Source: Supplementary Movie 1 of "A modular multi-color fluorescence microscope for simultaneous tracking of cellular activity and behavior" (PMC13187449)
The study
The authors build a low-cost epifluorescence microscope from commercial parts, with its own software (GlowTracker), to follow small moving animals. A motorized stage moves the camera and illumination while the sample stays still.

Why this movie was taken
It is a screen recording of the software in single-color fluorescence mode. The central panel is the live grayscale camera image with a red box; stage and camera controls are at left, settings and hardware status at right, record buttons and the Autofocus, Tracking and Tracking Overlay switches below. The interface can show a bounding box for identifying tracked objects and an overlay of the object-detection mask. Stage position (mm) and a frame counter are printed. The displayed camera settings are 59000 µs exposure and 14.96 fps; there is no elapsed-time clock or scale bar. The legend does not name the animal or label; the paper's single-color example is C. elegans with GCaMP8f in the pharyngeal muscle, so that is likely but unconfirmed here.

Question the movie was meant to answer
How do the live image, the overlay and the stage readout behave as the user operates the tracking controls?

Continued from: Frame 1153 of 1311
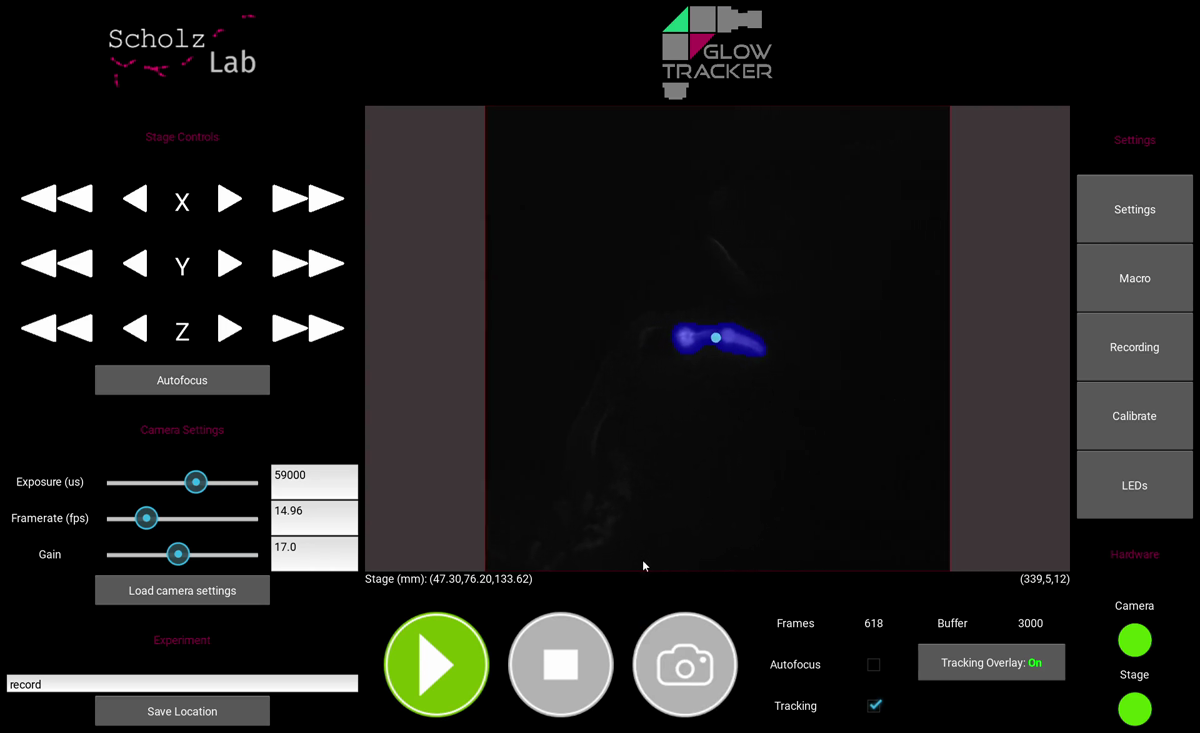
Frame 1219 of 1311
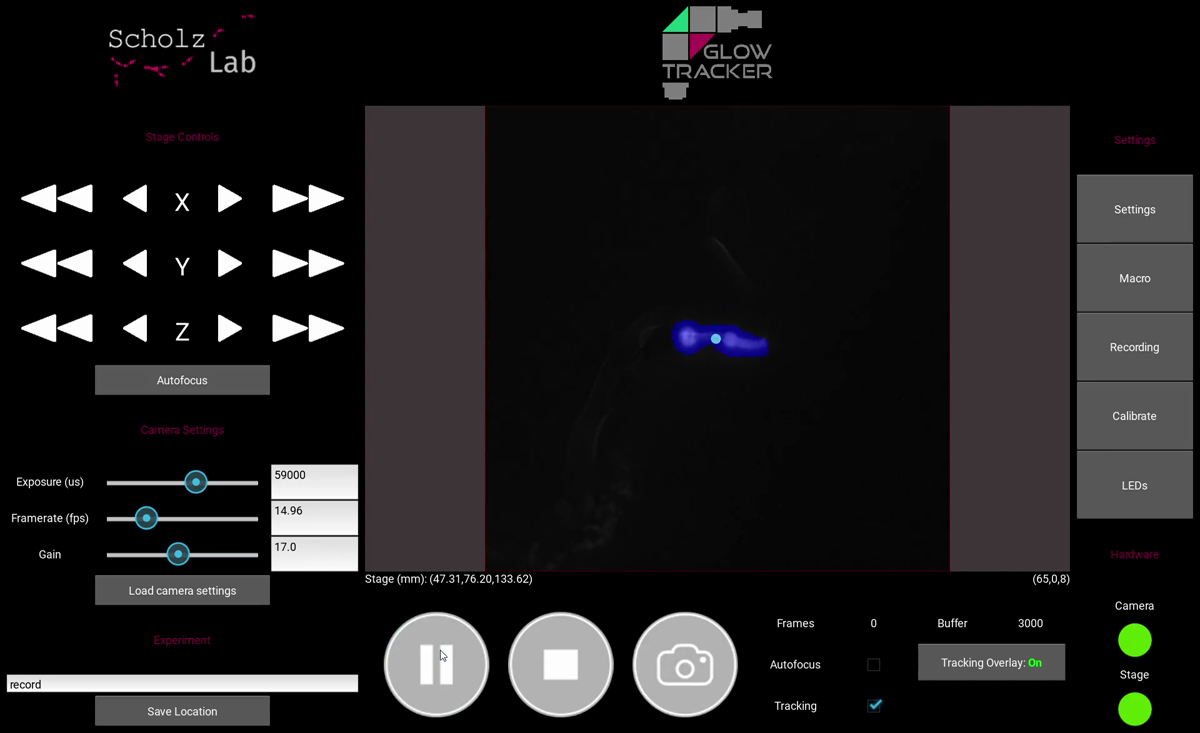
The worm has all but stopped crawling and is moving mainly its nose again. Over roughly 2 s the terminal bulb gains no more than a few percent of a pharynx length on the background streak, and the granular trunk patch barely moves, so forward drive has probably paused.

The corpus straightens against the isthmus in about 0.7 s, bends back toward the trunk's concave side over 1.1 s, then straightens again within roughly 0.4 s as the nose tip curves the other way. With the isthmus and trunk nearly still, these swings probably come from anterior head muscles acting largely independently of the body wave, as in the earlier foraging-like episode.

The stage readout wavers by only 0.01 mm, probably small corrections as the swinging corpus shifts the tracked centre. The operator has just clicked the play/pause control and the counter reads 0, so a paused live view could make the worm look still from here. The bulb's brightness, readable beneath the mask, stays nearly constant, so no pumping-linked flash is evident.

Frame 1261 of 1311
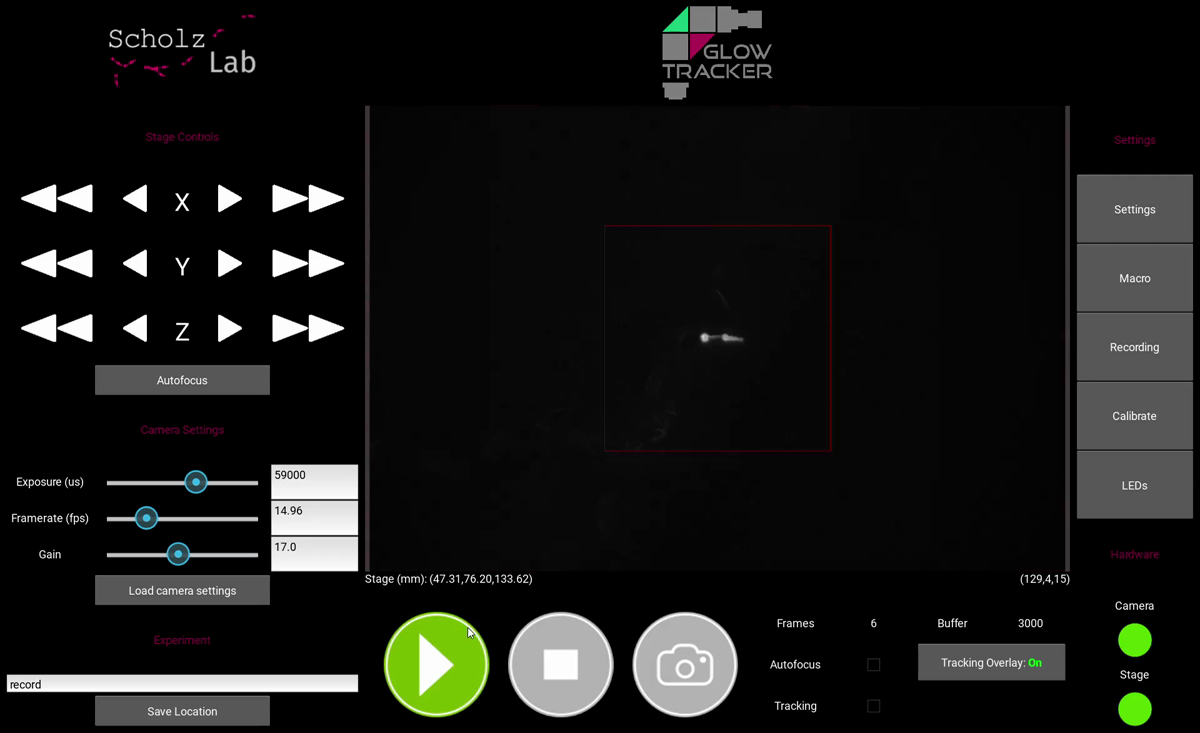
The worm has barely moved by the time live imaging resumes, so its pause in crawling probably continues. Most of this interval of roughly 1.4 s says nothing about behaviour: as suspected, the view was frozen, with the counter at 0 and the pharynx identical throughout, so that stillness belongs to the camera.

Once the counter reaches 6, the terminal bulb lies within a few percent of a pharynx length of its earlier place relative to the background streak, and the trunk patch has not visibly shifted. Tracking is off and the stage unchanged, so the worm itself stayed close by. The nose looks slightly straighter, perhaps from another small head-muscle swing, but the pharynx appears only half as large in the restored full view, so this is uncertain.

That wider view shows no other comparably bright object, which helps explain why the tracker never lost this pharynx. The mask is gone, but a frozen image and a few live frames still leave pumping unresolved.

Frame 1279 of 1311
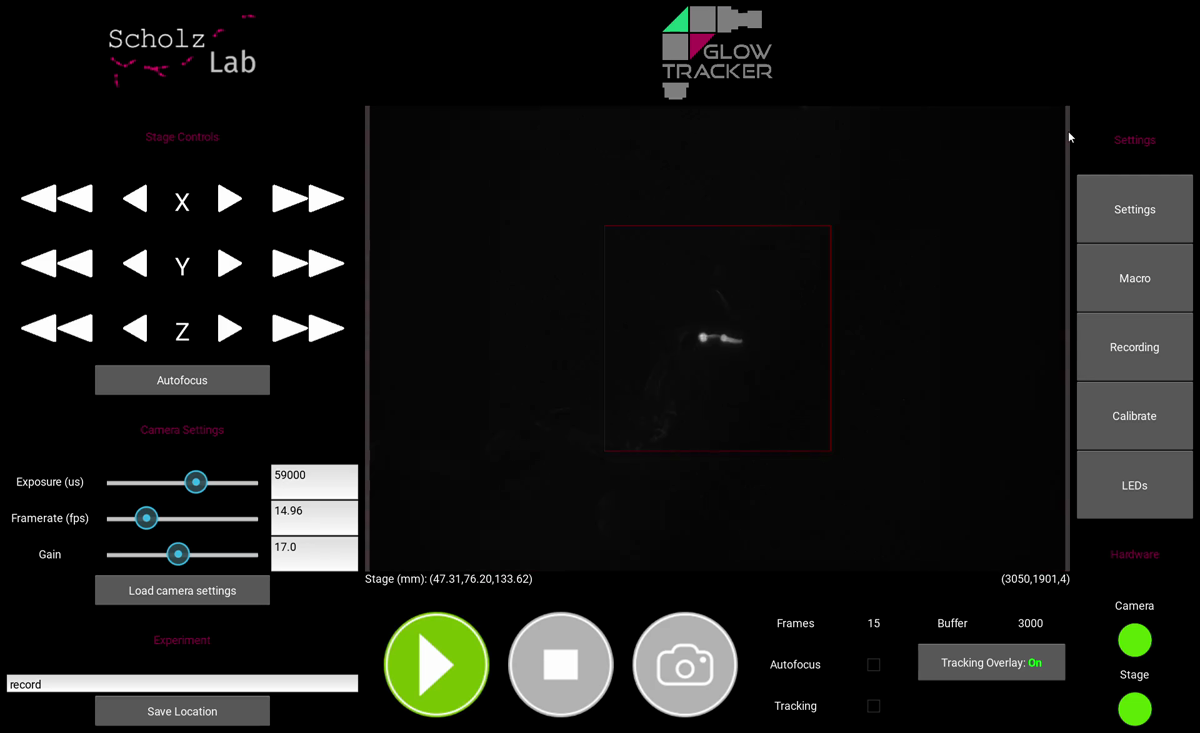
The worm continues its foraging-like head movement while its body stays almost in place. Over nine camera frames (about 0.6 s), the procorpus first bends some 20 degrees further toward the trunk's concave side within 0.4 s, then undoes nearly all of that bend in the next 0.2 s. The quick return suggests that the anterior head muscles on the bent side relax as the opposing ones shorten, perhaps helped by elastic recoil of the cuticle.

The terminal bulb and metacorpus slip tailward by only about 4 to 5 percent of a pharynx length against the background streak. The stage is fixed and Tracking is off, so this is the worm's own motion: probably recoil from the nose swing, or conceivably the start of another reversal, but too small to decide. The trunk patch has not visibly moved.

The bulb's lobes are distinct and the pharynx shows no clear brightness change, but so few, widely spaced views cannot settle whether it is pumping.

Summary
The system is probably a C. elegans carrying a fluorescent pharynx, its muscular feeding tube. Opposing body-wall muscles bend the worm, moving the pharynx with the head; the microscope uses the bright pharynx as its target. Times come from the camera counter. Over the first 8 s (to frame 235) the worm crawled forward through a deep head bend, then crept and swung its nose while the stage was jogged, probably by hand. Tracking began near 15 s (frame 460). From about 18 s the worm reversed, first at 0.065 mm/s and then in slower bouts separated by two pauses of about 1 s, ending around 28 s (frames 628–844). It then crawled forward again at about 0.02 mm/s (frames 985–1153), retracing its own track to within about a sixth of a pharynx length, probably because neural drive switched from backward to forward circuits. By 38–40 s it had nearly stopped (frames 1153–1219), and nose swings continued after live imaging restarted (frame 1279), with a slight forward creep in the last second. Pharyngeal fluorescence showed no fast pulses of a tenth or more, so pumping-linked calcium flashes were not evident; whether the label is GCaMP8f remains unknown.

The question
The movie answers it clearly for basic tracking and partly for performance. Before tracking, the worm moves under a fixed stage unless the stage is jogged (frames 1–328). Switching Tracking on brings a prompt (385–409); after the click, the stage moves 0.14 mm and the view is cropped around the pharynx (460). The mask then covers the whole pharynx (466), and the stage follows reversal and forward crawling (628–1153), keeping the pharynx within about 0.02 mm of the view's centre. Stage travel matches the terminal bulb's own travel, so head swings alone add little. Turning the overlay off leaves tracking running (673–985). After the restart, Tracking is off and the full view returns (1261–1279). Limits remain: one slow worm, a readout slightly out of step with the image (the scene was already sliding at frame 235 with the readout unchanged), and no test of Autofocus, which stayed unchecked.

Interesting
The worm backed up for roughly 10 s, pausing twice, and then crawled forward along almost the same track with no reorienting turn. The reversal could be spontaneous, or an avoidance response to the excitation light, which C. elegans can sense through LITE-1; a light pulse evokes reversals in wild type [PMC7755287]. The reversal is certain and its cause unknown, although it began some 18 s into a recording that was already illuminated. Comparing reversal rates across light intensities in wild-type and lite-1 worms would test it.

The nose swung in about 0.4 s per stroke while the body nearly stayed put (frames 451, 1219, 1279). This probably reflects foraging, with head motor circuits running partly independently of the body wave. The separation is well supported; the circuit is not. Imaging or silencing RMD neurons, on and off food, would test it.

The pharynx did not flash. In other work, pharyngeal GCaMP8f gives clear fluorescence peaks with each pump even at low magnification [PMC11457936]. Either the worm was not pumping, the label does not report calcium, or the compressed screen recording hides small peaks. The terminal bulb's steady extra brightness then fits thicker muscle or more sensor better than activity, with low confidence. Adding a calcium-insensitive red protein under the same promoter, and recording raw, faster images with the grinder visible, would separate these and reveal pumping.

